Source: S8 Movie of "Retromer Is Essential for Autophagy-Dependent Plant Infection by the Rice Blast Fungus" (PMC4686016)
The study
The authors delete or GFP-tag the retromer cargo-recognition proteins MoVps35, MoVps26 and MoVps29, and test what they do in autophagy, in development of the appressorium (the infection structure formed at the tip of a conidial germ tube) and in plant infection.

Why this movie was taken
It is part of the basic description of where the retromer subunits are in living cells; similar movies were made for MoVps35-GFP and MoVps26-GFP. Germinated conidia express MoVps29-GFP (green). The caption does not name the red signal; it is probably FM4-64, which the paper uses to stain endosomal and vacuolar membranes. One merged two-colour panel, no separate channels. Spinning-disk confocal microscope, 100x objective. The printed clock runs from 0.0 to 14.7 s, with about 53 distinct frames (roughly 0.3 s apart if evenly spaced); many file frames are repeats. Scale bar 10 µm.

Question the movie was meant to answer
Where in germinated conidia is MoVps29-GFP, how does it behave over several seconds, and how does its position relate to the red-labelled structures?

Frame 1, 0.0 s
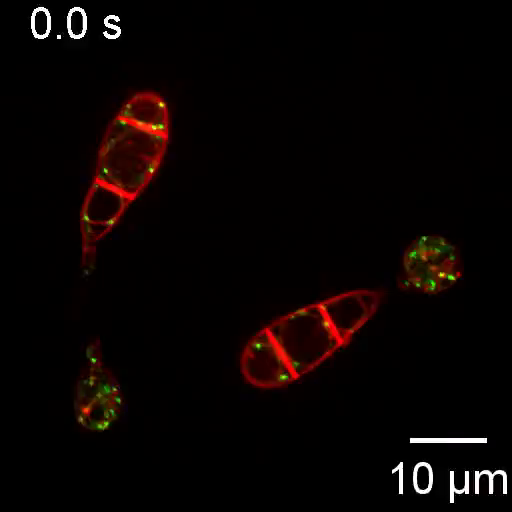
Two three-celled conidia of *Magnaporthe oryzae* have germinated, and each appears to have formed a young appressorium, the swollen cell that will later build pressure to breach the leaf. The left conidium's germ tube leaves its tapered end cell and drops out of focus before reaching its appressorium; the other's tube is almost entirely out of plane.

MoVps29 belongs to the retromer cargo-recognition trimer with MoVps35 and MoVps26. In yeast and animal cells, this trimer works on endosomes, retrieving membrane proteins such as sorting receptors before they are delivered to the vacuole. The movie asks whether MoVps29-GFP sits on such compartments here, and whether they move within seconds.

At the start, MoVps29-GFP is concentrated in discrete puncta, as expected of protein gathered on small organelles. Conidial cells hold only a few, lying near septa and in the thin cytoplasm around large dark compartments, probably vacuoles. Both appressoria are crowded with them, perhaps reflecting active trafficking there, although the focal plane may also cut through more cytoplasm.

The second label, probably FM4-64, marks cell outlines and septa most strongly, with fainter internal membranes. Some puncta touch or overlap it and many do not, so association with endosomes or vacuoles is plausible but unproven from one frame.

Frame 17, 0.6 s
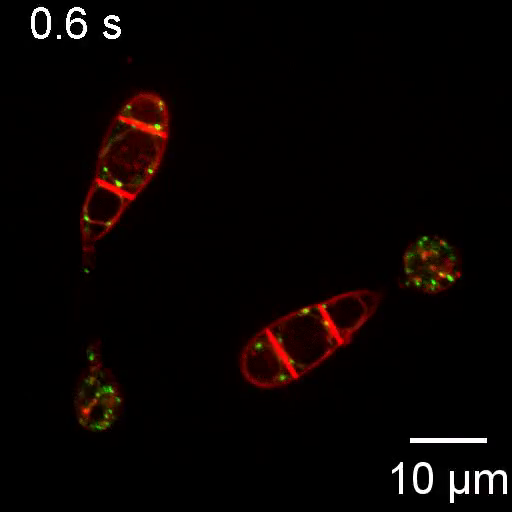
MoVps29-GFP compartments in the same cell behave differently: some stay put while others shift or appear within 0.6 s. In the left conidium's tapered cell, two puncta keep their places on the membrane around the large dark compartment, as if docked there or confined in the thin cytoplasm. At the septum nearest the rounded end, two puncta about 1 µm apart close up and can no longer be separated. This could be clustering or fusion, but overlap or one leaving focus would look the same.

A bright punctum also appears beside the other septum, in the middle cell, between 0.3 and 0.6 s. An organelle moving into the focal plane is likelier than retromer assembling from scratch so quickly; motor-driven transport or diffusion could bring it there. In the right middle cell a side-wall punctum brightens over the same interval, while one facing the tapered cell's septum stays put.

Both appressoria stay crowded. Most puncta are too close together to follow, but the brightest at the right appressorium's edge keep their places, so crowding there does not mean everything is moving. Stronger red-labelled internal patches still overlap only some of them.

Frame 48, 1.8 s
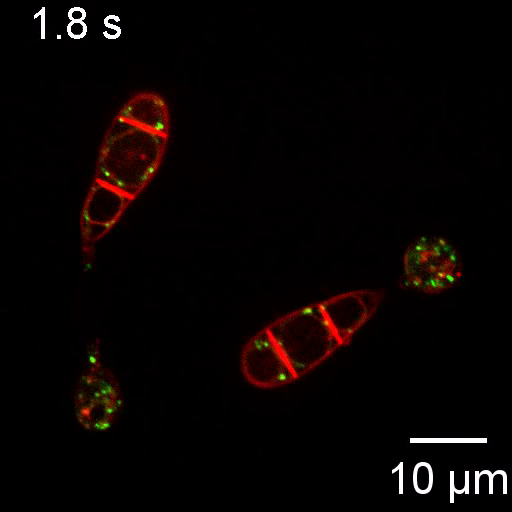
MoVps29-GFP compartments mix holding position with rapid turnover at new places. In the left conidium's middle cell, the punctum that appeared beside the septum near the tapered end is still there over a second later, though dimmer, which fits an organelle that arrived and paused. Another appears between it and the side-wall punctum at 1.5 s. By 1.8 s one lies closer to the side-wall punctum, about 1.8 µm along the vacuole's rim. A single organelle would have had to cover that in 0.3 s, about 6 µm/s, which is fast for motor-driven endosomes, so two different puncta are at least as likely. The side-wall punctum itself does not move.

In the right conidium's rounded end cell, one punctum dims and spreads, then resolves into two or three by 1.8 s. An endosome may have divided, or a cluster loosened or tilted through focus.

Red-labelled specks inside the left middle cell's presumed vacuole shift without matching MoVps29-GFP. They are probably material drifting in the lumen, whereas MoVps29 stays in the surrounding cytoplasm, as expected of a protein that binds the cytosolic face of membranes.

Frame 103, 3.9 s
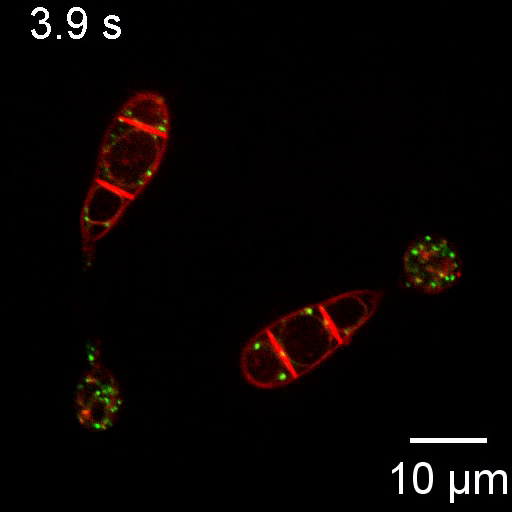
MoVps29-GFP compartments keep regrouping locally, while a few hold their positions. In the left conidium's middle cell, the side-wall punctum barely moves for two seconds as others gather beside it. They form a short row along the vacuole's rim by 2.4 s, then thin to one faint companion by 3.9 s, while a new punctum shows briefly on the opposite rim from 3.3 s. This suggests organelles pausing at shared sites in thin cytoplasm, though passage through focus could contribute.

In the rounded end cell, the bright punctum beside the septum stretches along it at 2.4 s, recompacts, spreads again at 3.3 s, and by 3.6 s is one main punctum with faint companions. A loose cluster, or an organelle tilting through focus, fits that return better than endosome fission. In the right appressorium, an elongated peripheral punctum resolves into two at 3.6 s, about 0.5 µm apart; division or two neighbours drawing apart would look alike.

In the right conidium's rounded end cell, the group that had resolved into two or three is a single bright punctum again, making lasting division less likely than loose clustering or tilting. At 3.9 s, MoVps29-GFP also overlaps the middle of the adjacent septum, where a pore might lie, but no crossing is visible.

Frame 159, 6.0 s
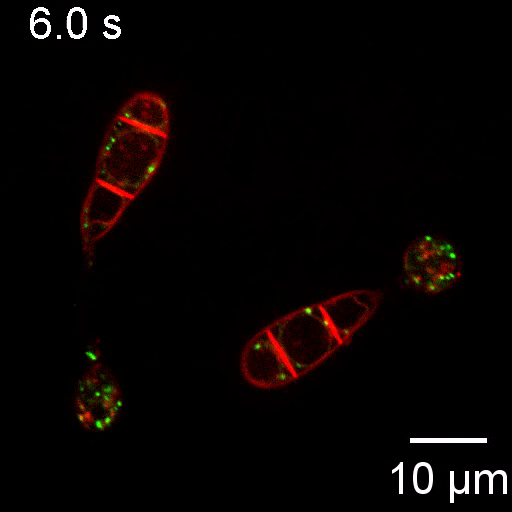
A MoVps29-GFP compartment in the left germ tube makes the clearest directed run so far, toward its conidium rather than toward the appressorium. The only punctum visible in that stretch of tube had crept about 1 µm that way since 0.6 s; between 3.9 and 4.5 s it covers another 1.3 µm, about 2 µm/s. It then pauses beside a red-labelled band across the tube's base and fades by 5.7 s. Two successive steps in one direction suit motor-driven transport, though cytoplasmic flow could also carry it.

In the right conidium, the signal over the septum's middle is followed at 4.2 s by one about 1.8 µm nearer the side wall. From 4.8 s an elongated punctum lies on the middle-cell side, but MoVps29 had been faintly present at that site before. Sliding along the septum is therefore unproven, and passage through a pore is neither shown nor excluded.

In the left middle cell, the side-wall punctum, which had stayed within 0.7 µm for five seconds, is gone at 5.4 s. A brighter group fills that rim at 5.7 s and leaves one large punctum at 6.0 s, while a row sharpens along the opposite rim. Exchange of organelles, along the rim or in depth, is likelier than one stable resident.

In the neck leading into that conidium's appressorium, two puncta give way to one elongated signal, either a tubule or abutting endosomes. Red-labelled specks inside the right middle cell's vacuole roam without MoVps29, supporting free luminal material.

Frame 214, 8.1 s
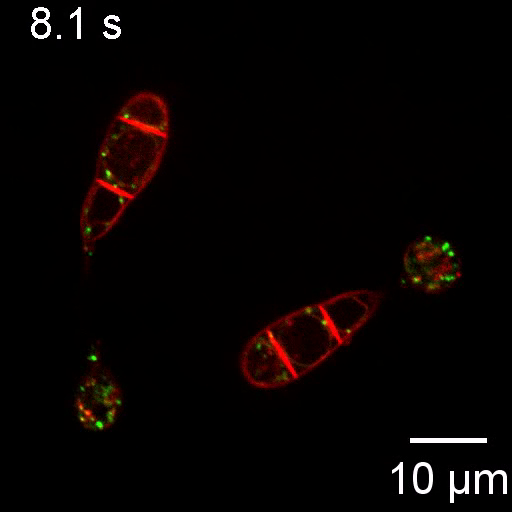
MoVps29-GFP compartments leave even a well-used site empty for over a second. In the left middle cell, the large side-wall punctum fades within 0.3 s of 6.0 s, is gone by 6.6 s and has not been replaced by 8.1 s. The row on the opposite rim thins too, leaving one punctum that stays put from 6.9 to 8.1 s; new ones then lie lower on that rim and along the septum toward the tapered cell. Redistribution through the thin cytoplasm around the vacuole is likely, though none can be followed, and exchange through focus could contribute. A punctum also appears across that septum, but no crossing is visible.

The right conidium is steadier. Two puncta in its middle cell, near the septum facing the tapered cell, hold their places for two seconds, probably tethered or confined between vacuole and septum. In its rounded end cell, the single punctum splits, smears and partly recompacts, again favouring a loose, changing cluster. Another punctum shows at the rounded pole at 7.5 s, overlapping the red label, lies slightly further inside at 7.8 s and is gone by 8.1 s, probably an endosome passing through focus.

In the right appressorium, many bright puncta stay near the periphery while broader red-labelled patches lie further inside, so the labels overlap only partly. The neck signal on the left rounds up, leaving tubule or abutting endosomes unresolved.

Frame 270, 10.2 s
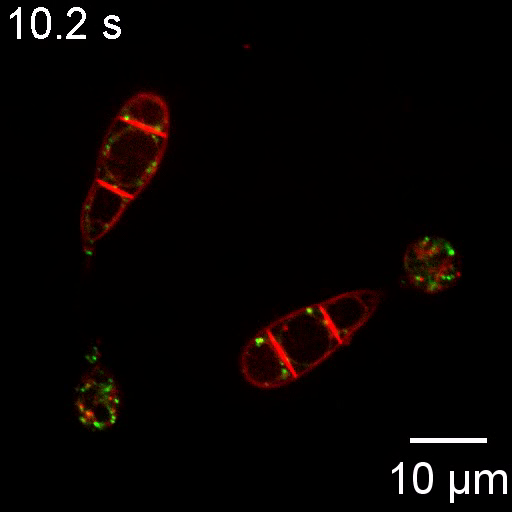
MoVps29-GFP compartments gather and disperse at preferred sites around the vacuole, and the side-wall site emptied earlier is reoccupied. In the left middle cell, a group at the corner nearest the tapered cell, on the side away from that site, stays bright to 9.3 s and fades by 10.2 s. Others appear at the side-wall site by 8.7 s and form a short row there. The groups coexist, so this is not one cluster crossing the cell; separate arrivals along the rim, or focal exchange, are likelier.

In the right conidium's rounded end cell, the dim punctum brightens at 8.4 s, becomes a chain reaching toward the septum at 9.0 s, then draws together by 10.2 s. Loosely linked endosomes seem likeliest, though a short-lived retromer tubule could contribute.

The left neck signal breaks into several dimmer puncta, favouring abutting endosomes over one tubule. At the base of that conidium's germ tube, a punctum stays for two seconds where the punctum that ran up the tube had paused, so this is probably another shared stopping place. Beyond the left septum, the punctum in the tapered cell is lost after 8.1 s. A faint signal overlies the septum at 8.4 s, so passage through a pore can be neither shown nor excluded.

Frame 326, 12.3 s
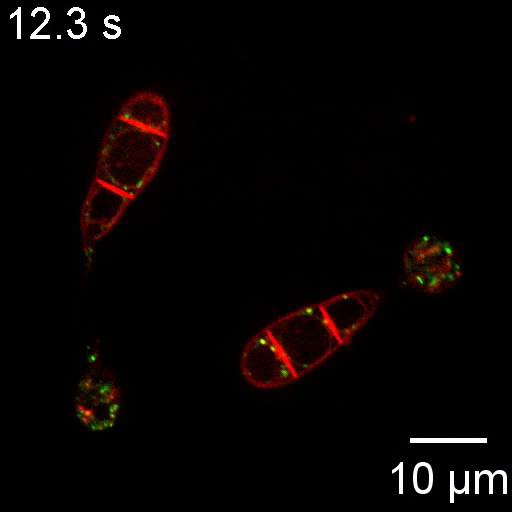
MoVps29-GFP compartments keep revisiting the same sites, and movement in depth probably contributes. In the right conidium's rounded end cell, the bright group dims sharply at 10.5 s to a faint smear and then a faint chain, without leaving altogether. A stronger punctum is back at nearly the same place by 11.7 s, and a second lies closer to the septum by 12.3 s. Organelles tilting or moving partly out of the focal plane and back, or a cluster spreading and regathering, would both fit. MoVps29 detaching and reloading is possible but less likely.

In the left middle cell, activity shifts to the other corner near the tapered cell, on the side-wall side and about 4 µm across the cell from the corner used earlier. It brightens at 10.5 s, holds two strong puncta at 11.1 s, empties within 0.3 s, then gains an elongated one at 12.3 s. The thicker cytoplasm at both corners probably collects passing endosomes. A bright punctum also sits at the rim near the opposite septum from 10.5 to 11.1 s. By contrast, the right middle cell's side-wall punctum stays put throughout, suggesting tethering.

At the left germ tube's base, the single punctum stays in place while fainter ones appear near it along the tube, without clear directed transport.

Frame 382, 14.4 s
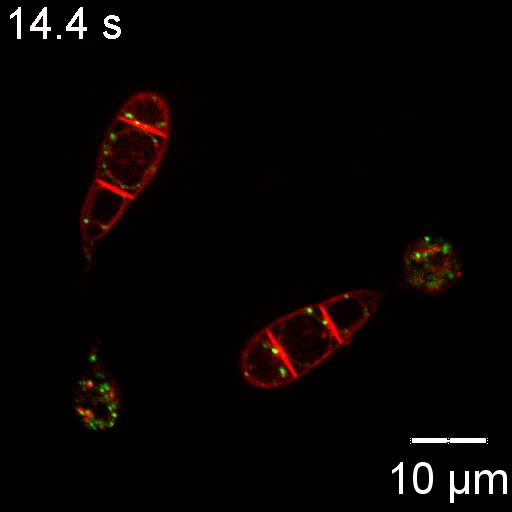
MoVps29-GFP compartments can sit at fixed sites for seconds while their brightness rises and falls, so fading need not mean departure. In the right conidium's rounded end cell, three puncta stay separate and nearly in place. The one beside the septum brightens over the first second and holds, while its neighbour stays bright until 13.8 s and then dims and shifts slightly, probably through movement in depth, though changing MoVps29 load cannot be excluded. Two puncta in the middle cell, at the side wall and facing the other septum, also hold, fitting tethering.

In the left conidium, a punctum appears at 12.6 s over the septum nearest the rounded end, within 1 µm of its middle, and stays to 14.4 s. An endosome parked at a septal pore, or lying above or below the septum in depth, would look the same; no crossing is visible.

Elsewhere traffic continues. In the left middle cell, the side-wall-side corner empties while a row sharpens along the opposite rim. In the right appressorium, a punctum on the side facing the conidium emerges by 13.5 s, peaks at 13.8 s and shrinks, consistent with an endosome or cluster passing through focus.

Red-labelled specks again roam the right middle vacuole's interior without MoVps29. The protein remains on small compartments around vacuoles, only partly overlapping the red label; endosomal identity is likely but unproven here.

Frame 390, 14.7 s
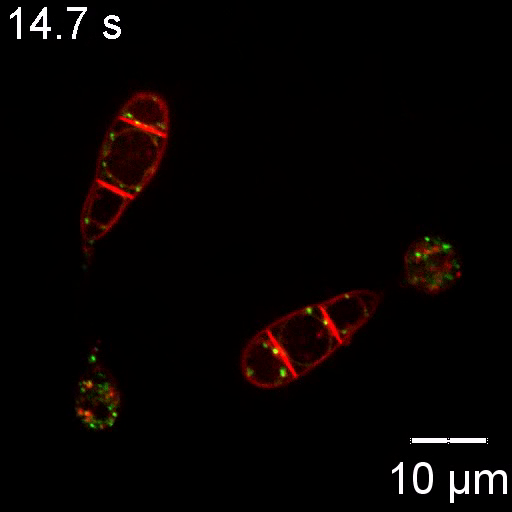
MoVps29-GFP compartments mostly hold position over this last 0.3 s, with brightness changing more than place. In the right conidium, three puncta beside the septum in the rounded end cell and two in the middle cell stay put, supporting tethering or confinement. The punctum over the left conidium's septum also holds. Near the right conidium's rounded pole, a small punctum at the cell edge gives way to a broader one about 0.5 µm further inside; a short drift or a second organelle entering focus would both fit.

In the left middle cell, the rim row thins while a punctum brightens at the corner on the side-wall side, the one occupied at 11.1 and 12.3 s, again a revisited site. The right appressorium's peripheral puncta persist, one sharpening from a diffuse patch, probably by coming into focus.

Over 14.7 s, MoVps29 stays on small cytoplasmic compartments that park around vacuoles and septa, with turnover at shared sites and one clear run along a germ tube toward the conidium. Its partial overlap with the red label fits endosomes lying near or on vacuolar membranes, but does not establish their identity.

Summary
MoVps29 gathers on small compartments in the thin cytoplasm around large, presumed vacuoles. In yeast and animal cells, retromer sits on the cytosolic face of endosomes and retrieves membrane proteins before they reach the vacuole. In this fungus its partner MoVps35 is found on late endosomal and vacuolar membranes with the Rab7 homologue MoYpt7 (PMC7814966). From 0.0 s, MoVps29-GFP forms a few puncta per conidial cell and crowds both appressoria. Some sites are steady: in the right middle cell, a side-wall punctum from 0.6 s and one facing the tapered cell's septum are present in every frame to 14.7 s, probably tethered or confined. Others turn over: the left middle cell's side-wall punctum holds within 0.7 µm to 5.1 s, is lost at 5.4 s, replaced by a brighter group at 5.7 s, absent from 6.6 s and back by 8.7 s. In the right conidium's rounded end cell, a group dims at 10.5 s without vanishing and recovers by 11.7 s, suggesting movement in depth or loosening. One punctum in the left germ tube runs 1.3 µm toward the conidium between 3.9 and 4.5 s, about 2 µm/s. No flow toward the appressoria is evident. Both labels dim by about a fifth between 2.1 and 14.7 s, which bleaching would explain.

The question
The movie answers this partly. It clearly shows where MoVps29-GFP is: on cytoplasmic puncta around vacuoles, beside septa and in appressoria (0.0 and 14.7 s). It also shows behaviour: some sites persist (right middle cell, 0.6 to 14.7 s), while others empty and refill (left middle cell side wall, 5.4, 6.6 and 8.7 s; the corner near it, 11.1, 11.4 and 12.3 s). The germ-tube run is the best case for directed transport, but its motor is unknown. Fusion, fission and passage through septal pores remain unproven, because puncta also cross the focal plane. Many puncta lie on or beside red-labelled vacuolar rims, but in the appressoria the overlap is only partial (8.1 and 12.3 s). Endosomal association is likely, yet the merged panel, unnamed dye and lack of an endosome marker leave it unestablished.

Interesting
1. MoVps29 compartments repeatedly occupy sites beside septa, at the germ tube's base and at both vacuole corners near the left tapered cell. They could be tethered there, or merely collect where cytoplasm is thicker. Recurrence is clear; tethering is uncertain. In the study's companion movies of MoVps35-GFP, puncta still rearrange after MBC or LatA: pattern correlation across 0.6 s is 0.84 and 0.68, against 0.81 with DMSO. Those are single fields in which drug effect was not checked. Fast volumetric tracking of MoVps29 in many cells, with both drugs, would test it.

2. Red-labelled specks roam inside the middle-cell vacuoles without MoVps29-GFP (left at 1.8 s, right at 14.7 s). They could be autophagic bodies or internalised membrane awaiting breakdown. Loss of the vacuolar protease Spm1/MoPrb1 leaves granular particles in conidial vacuoles, and delivery of that protease needs MoVps29 (PMC12591164). Luminal position is likely, identity a guess. GFP-MoAtg8, electron microscopy and an autophagy mutant, which should lack autophagic bodies, would help.

3. In the right appressorium, MoVps29 puncta favour the periphery while broader red patches lie further inside (8.1 and 12.3 s); in the left, puncta surround a dark compartment (12.3 s). Separate endosomal populations are possible, but a single plane makes this only moderately secure. Three-dimensional imaging with Rab5, Rab7, vacuole and lipid-droplet markers through maturation would test it.

